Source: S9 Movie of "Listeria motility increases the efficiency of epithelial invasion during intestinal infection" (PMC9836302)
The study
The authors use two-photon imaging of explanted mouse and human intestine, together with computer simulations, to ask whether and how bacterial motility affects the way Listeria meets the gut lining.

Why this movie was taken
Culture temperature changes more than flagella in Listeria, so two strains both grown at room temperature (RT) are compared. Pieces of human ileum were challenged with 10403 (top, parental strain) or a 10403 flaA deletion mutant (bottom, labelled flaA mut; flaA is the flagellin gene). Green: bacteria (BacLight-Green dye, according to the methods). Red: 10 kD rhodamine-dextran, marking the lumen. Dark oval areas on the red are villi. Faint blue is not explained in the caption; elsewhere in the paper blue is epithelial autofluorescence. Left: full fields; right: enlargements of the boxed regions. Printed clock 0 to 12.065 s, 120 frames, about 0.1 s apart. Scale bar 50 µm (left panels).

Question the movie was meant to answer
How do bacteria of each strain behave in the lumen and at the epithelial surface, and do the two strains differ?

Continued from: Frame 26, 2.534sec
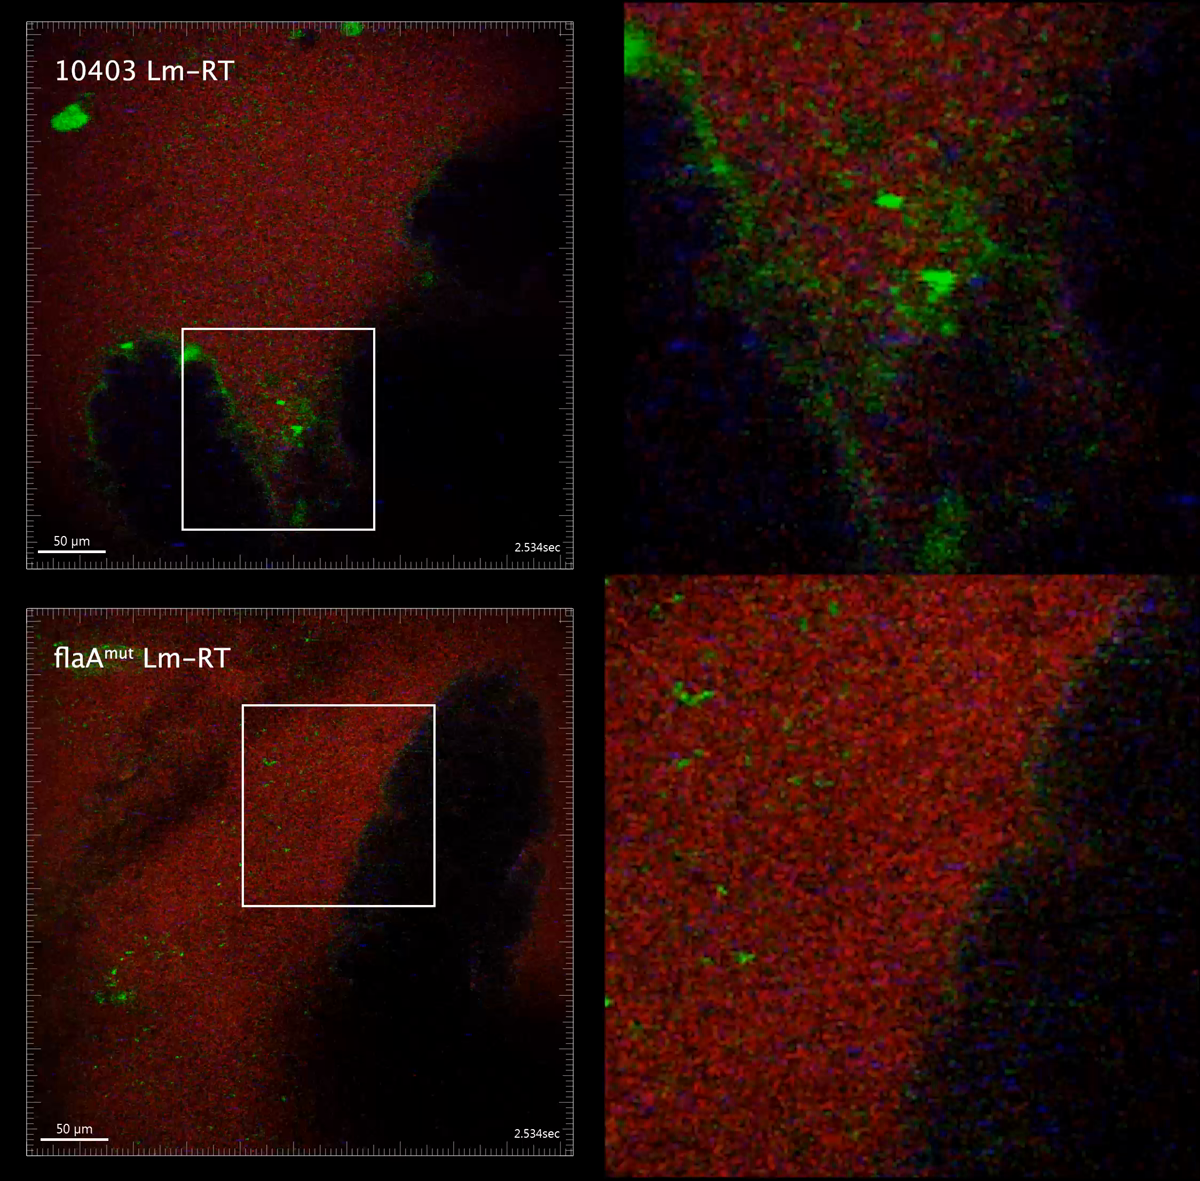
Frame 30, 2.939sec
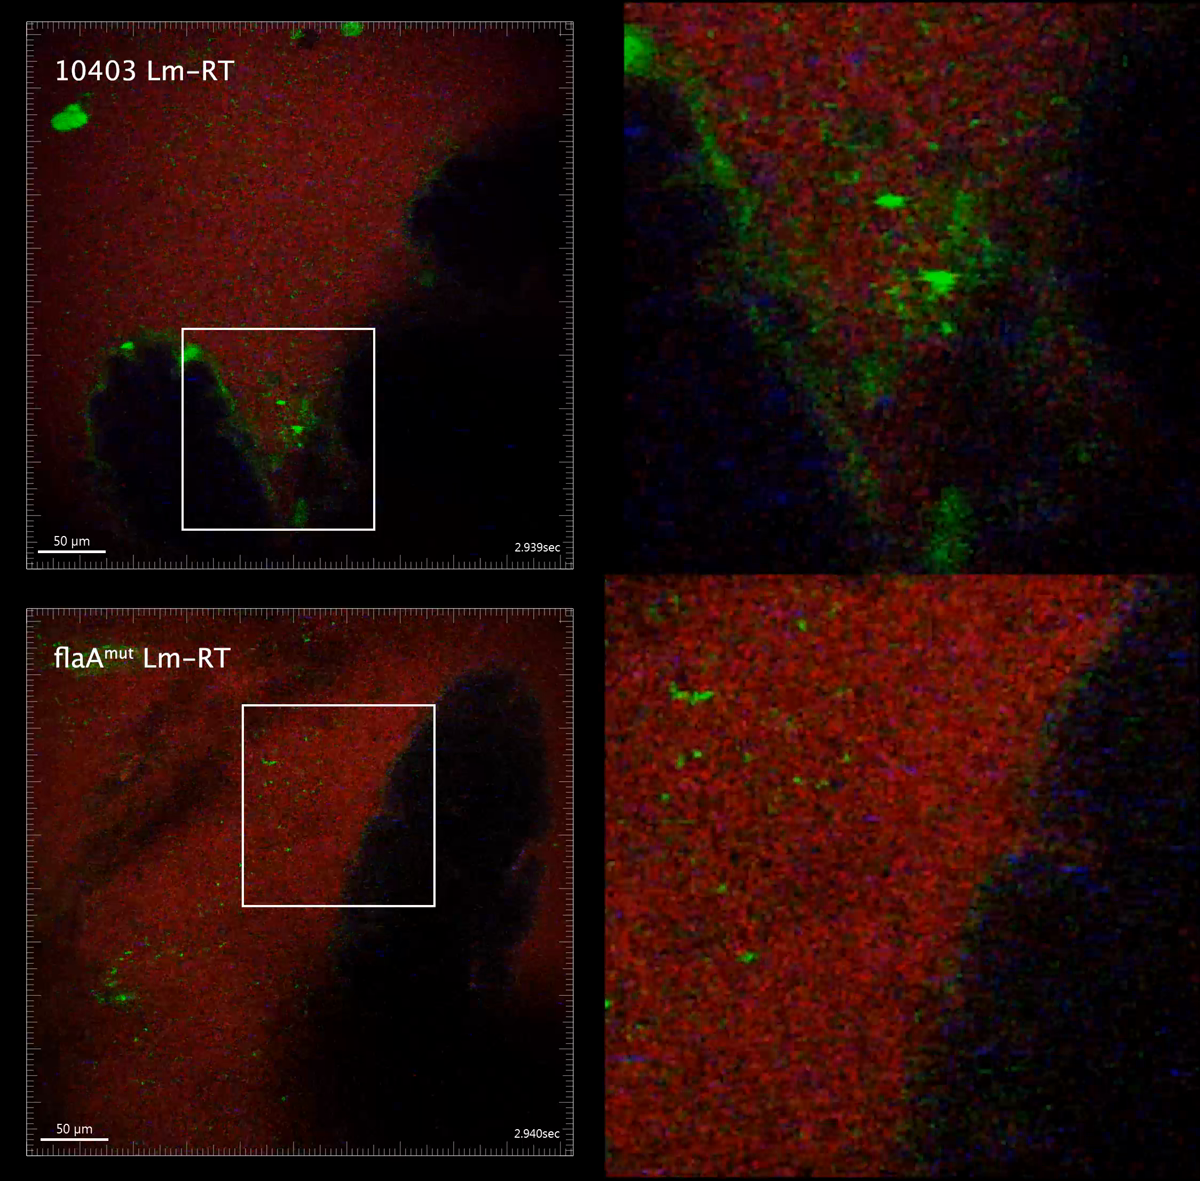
The flaA mutants keep jostling in place. Two faint cells, below and to the villus side of the small cluster, come into view early in this 0.4 s and then hold their positions within about 1 µm, whereas a 10 µm/s swimmer would have covered about 4 µm. They probably bobbed or turned into the optical plane, since a swimmer would be expected to keep going. The neighbouring pair and the cell nearer the villus base also stay put. The faint spot that had appeared several µm beside that cell is gone again, supporting a brief focal-plane crossing or noise rather than travel. The cluster stays bent and no mutant nears the epithelium.

In the parental sample, a bacterium in the lumen well above the bright cleft bodies makes the kind of run the mutants lack: it moves steadily for about 4 µm in this 0.4 s, roughly 9 µm/s, past material that does not move with it. Its heading is up into open lumen rather than toward the cleft. The two bright cleft bodies and the deeper patch remain lodged, and the hazy BacLight band beside them recurs, consistent with bacteria or dyed material held in mucus. The villus rim shows no clear gain.

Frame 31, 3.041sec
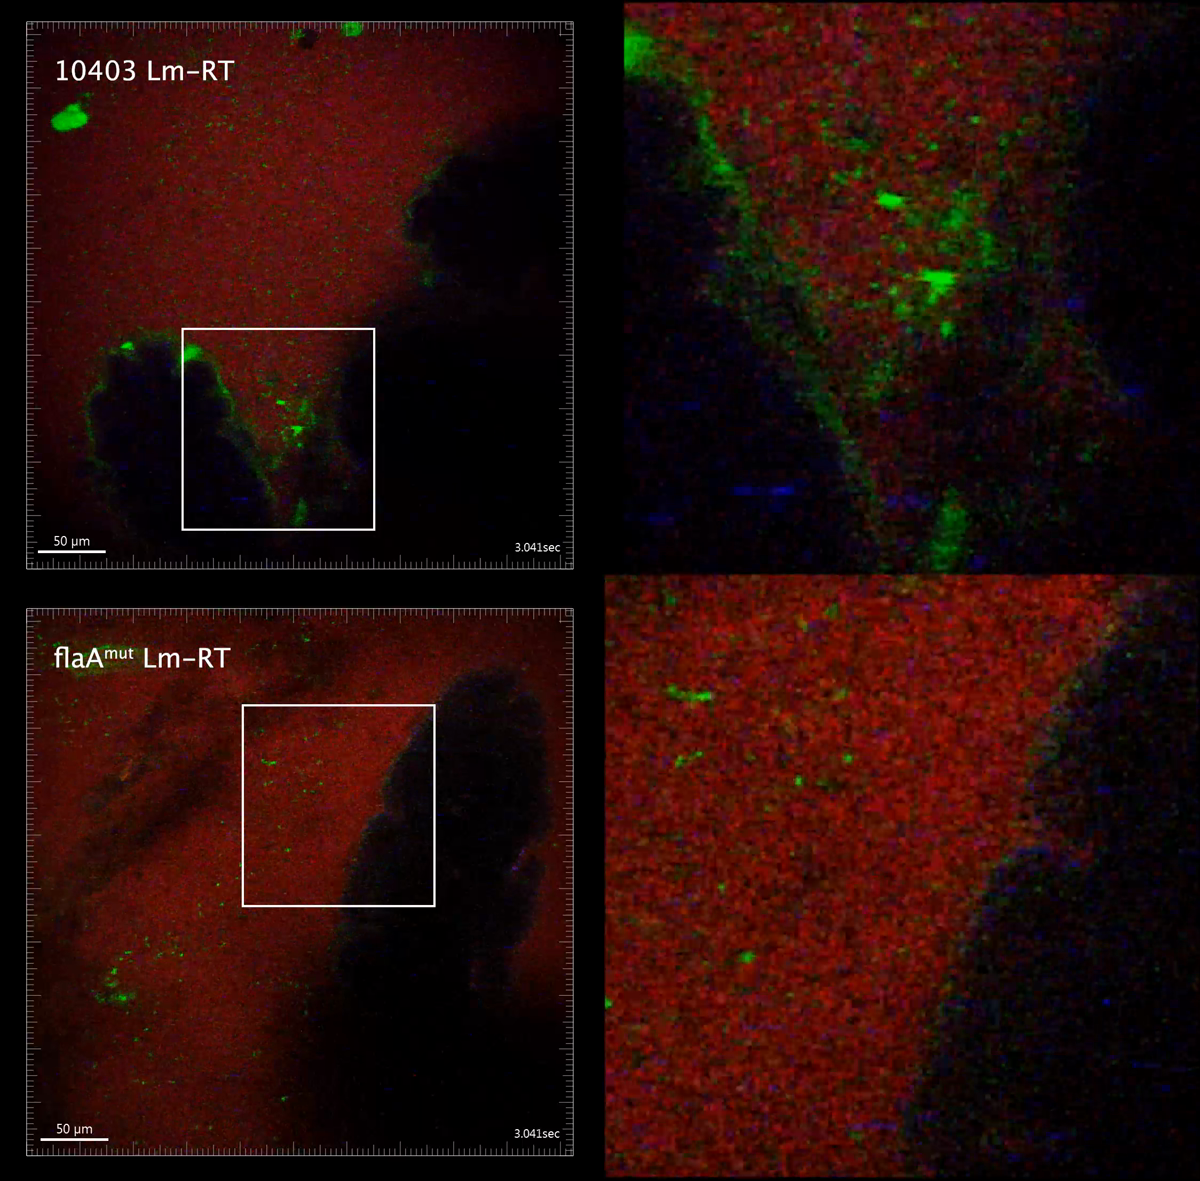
Neither strain visibly changes its overall distribution in this tenth of a second, when a 10 µm/s swimmer would cover only about 1 µm. The flaA mutants keep their arrangement: the small cluster, the cells on its villus side and the cell nearer the villus base hold position. One partner of the neighbouring pair fades while the other stays bright, and a faint cell below the cluster also drops out. Neither reappears nearby, so they probably tilted or bobbed out of the optical plane, or sank into noise.

In the parental sample, the bacterium running above the cleft bodies advances another 2 µm along the same heading, so its movement is directed rather than a random wobble. The two cleft bodies and the deeper patch remain lodged. BacLight signal looks stronger along much of the villus flank and around the cleft bodies, but bacteria could not swim in along a flank of roughly 100 µm this quickly. This frame is also smoother, as at 0.911 s, so the gain more likely reveals bacteria or dyed material already held there than new recruitment.

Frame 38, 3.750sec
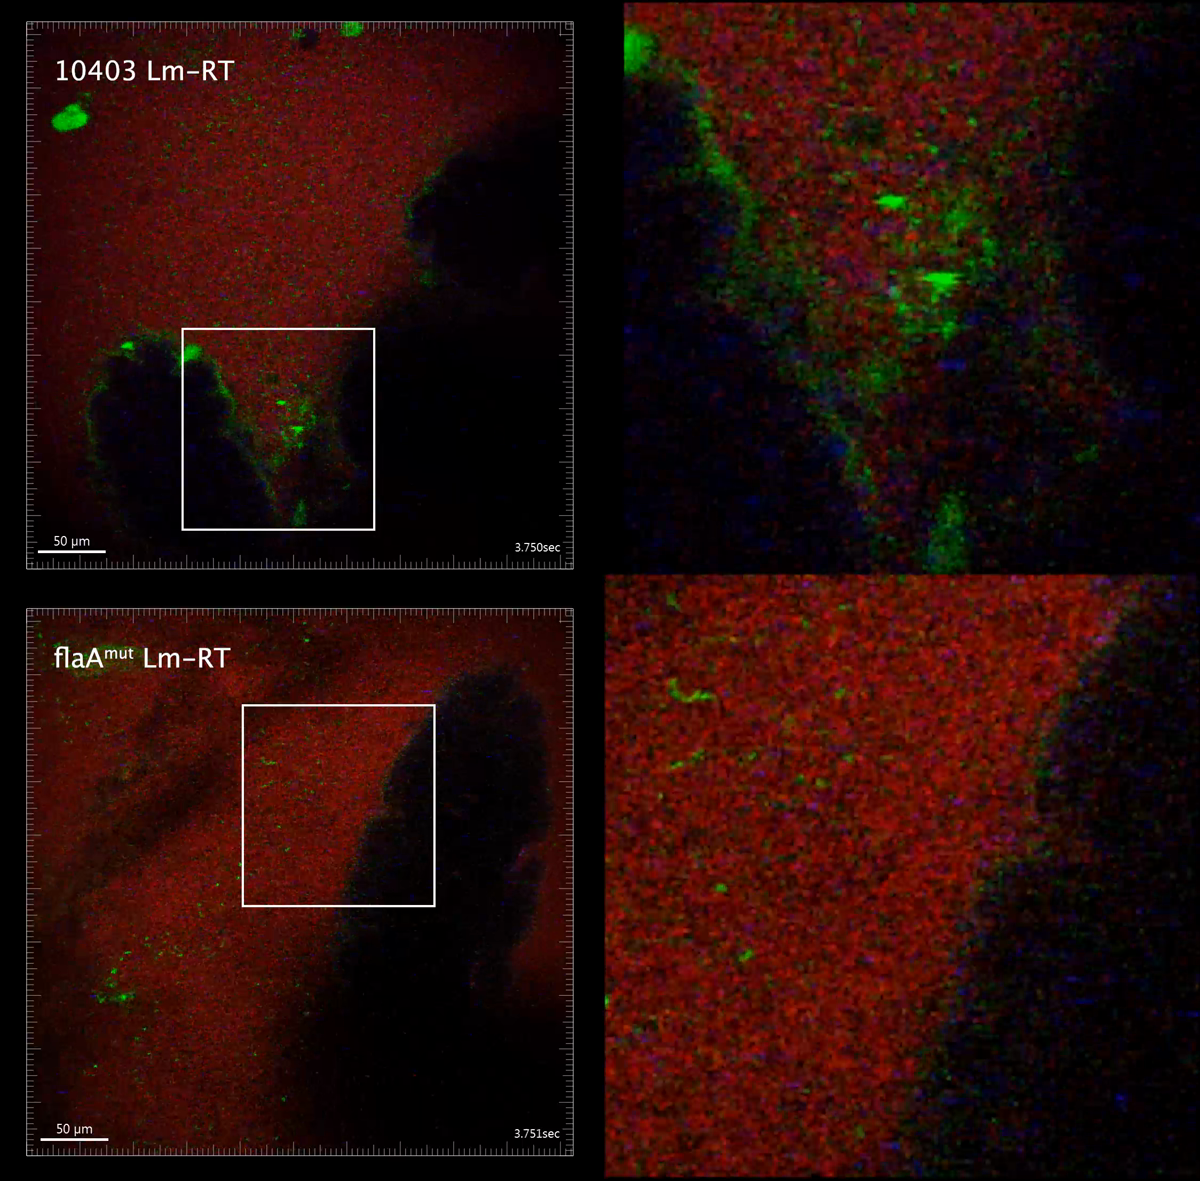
The flaA mutants still jostle without travelling. Over these 0.7 s a 10 µm/s swimmer would cover about 7 µm, yet the two cells nearer the villus base stay within about 1 µm. In the neighbouring pair, the partner that had faded is bright again while the other dims. That could look like one cell hopping about 6 µm, but both show together early in the interval, so they more likely tilt or bob through the optical plane at different moments. The cluster stays bent but is now stretched to about 12 µm, in keeping with a short chain slowly flexing or tilting.

Parental swimming is clearest here. In the open lumen far from the cleft, one bacterium that entered view just before this interval runs on a nearly straight path, covering about 11 µm in 0.6 s, or 18 µm/s, before it dims. The run above the cleft also continues for another 0.2 s. These two cells travel in different directions past neighbours that stay still, which shared flow or sample drift cannot produce. Both cleft bodies and the deeper patch remain lodged, and BacLight along the villus flank shows no gain. A round, dextran-poor spot about 10 µm wide above the cleft bodies is probably a shed cell or mucus.

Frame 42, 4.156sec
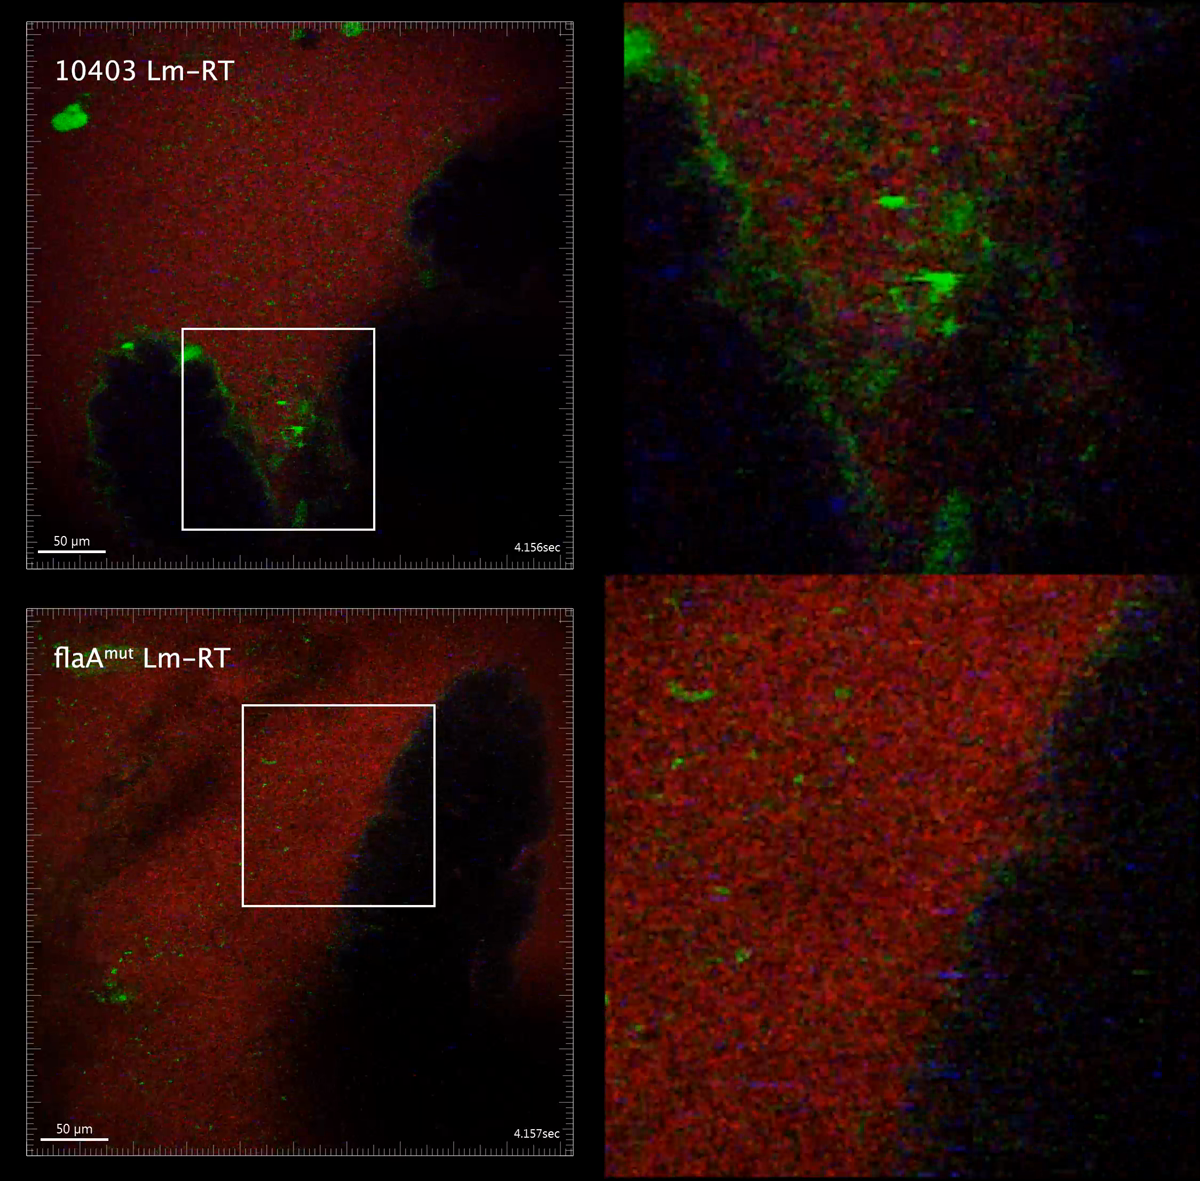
The flaA mutants remain passive over these 0.4 s, when a 10 µm/s swimmer would cover about 4 µm. The two cells nearer the villus base, the brighter partner of the neighbouring pair, and another cell farther up the lumen all stay within about 1 µm, and none advances on the epithelium. The small cluster looks smoother and keeps an open bend about 12 µm long. The gradual opening since the first second suggests a short, slightly flexible chain of cells, or one tilting through the optical plane.

In the parental sample, both cleft bodies and the deeper patch stay lodged, and the BacLight band along the villus persists without steady gain. The dim bacteria in open lumen again change places more than the mutants do in the same time, though no single run is clear in so short an interval. The round dextran-poor spot looks fainter in this frame but keeps its place, so a shed cell or mucus still fits. The parental strain therefore shows mobile cells in the lumen alongside a lodged population in the cleft.

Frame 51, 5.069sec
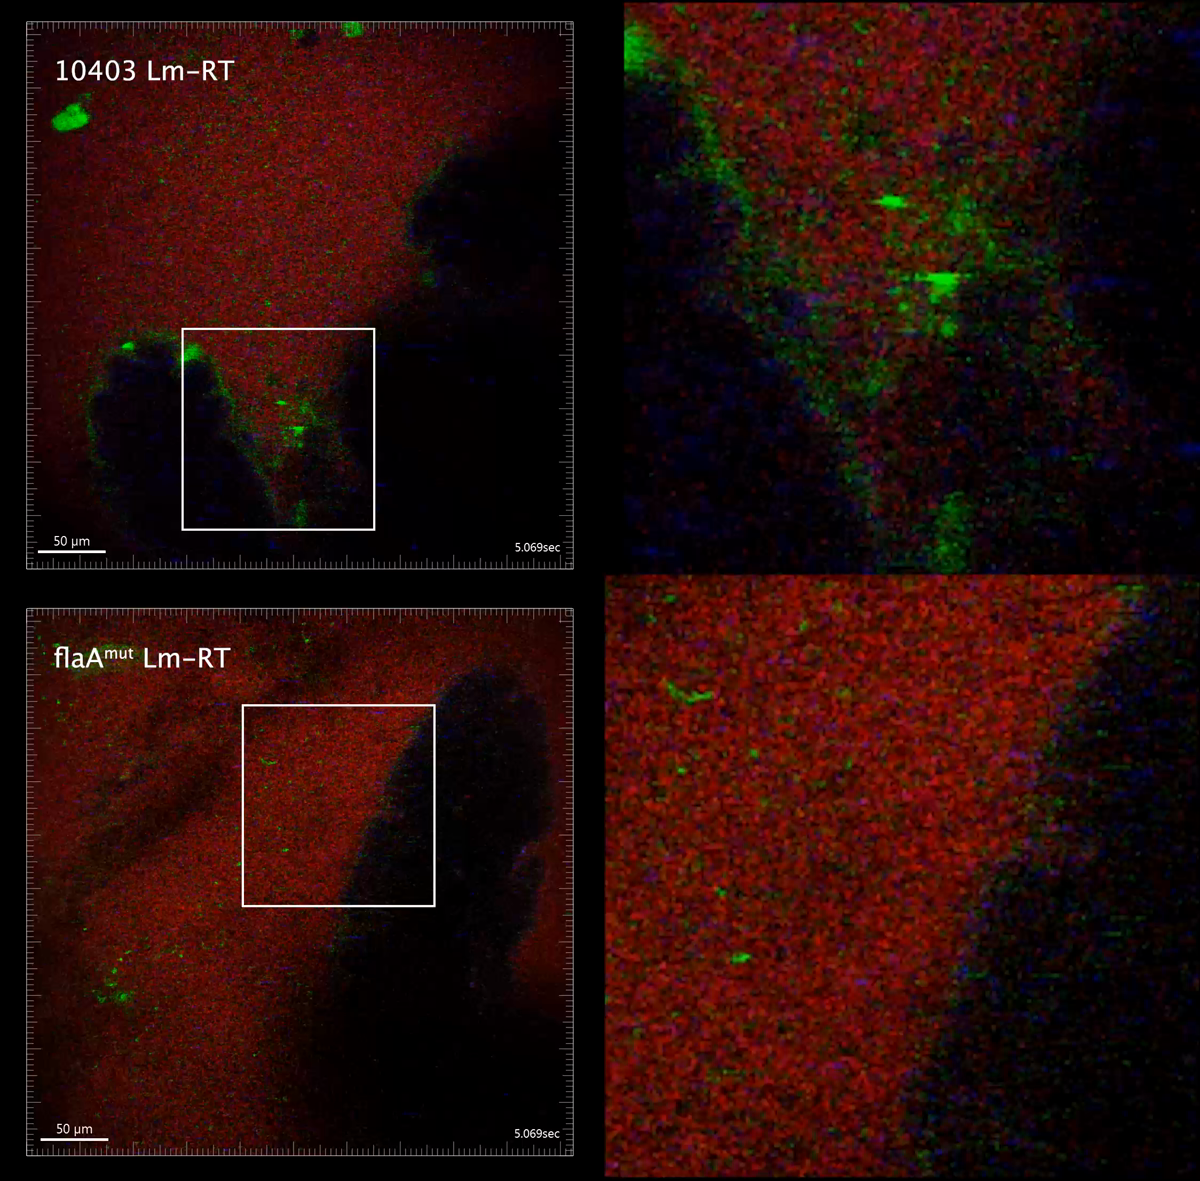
The flaA mutants stay where they are, over an interval long enough to be informative: a 10 µm/s swimmer would cover about 9 µm in these 0.9 s, but the two cells nearer the villus base stay within about 1 µm. Farther up the lumen, faint cells fade and return at the same positions, as expected if they bob or tilt through the optical plane, although noise contributes. The small cluster's fine outline flickers from frame to frame, but the open bend underneath persists, so a short chain lying nearly in the plane remains the best reading.

In the parental lumen above the cleft, a bacterium moves about 5 µm in 0.4 s, roughly 13 µm/s, and the rest of the dim cells have largely rearranged by the end of the interval. The cleft bodies, the small spot beneath them and the deeper patch remain lodged, probably in mucus. The BacLight rim persists without net gain, and its fainter, patchier look comes with a noisier frame. The round dextran-poor spot is visible in its old place, which favours a shed cell or mucus.

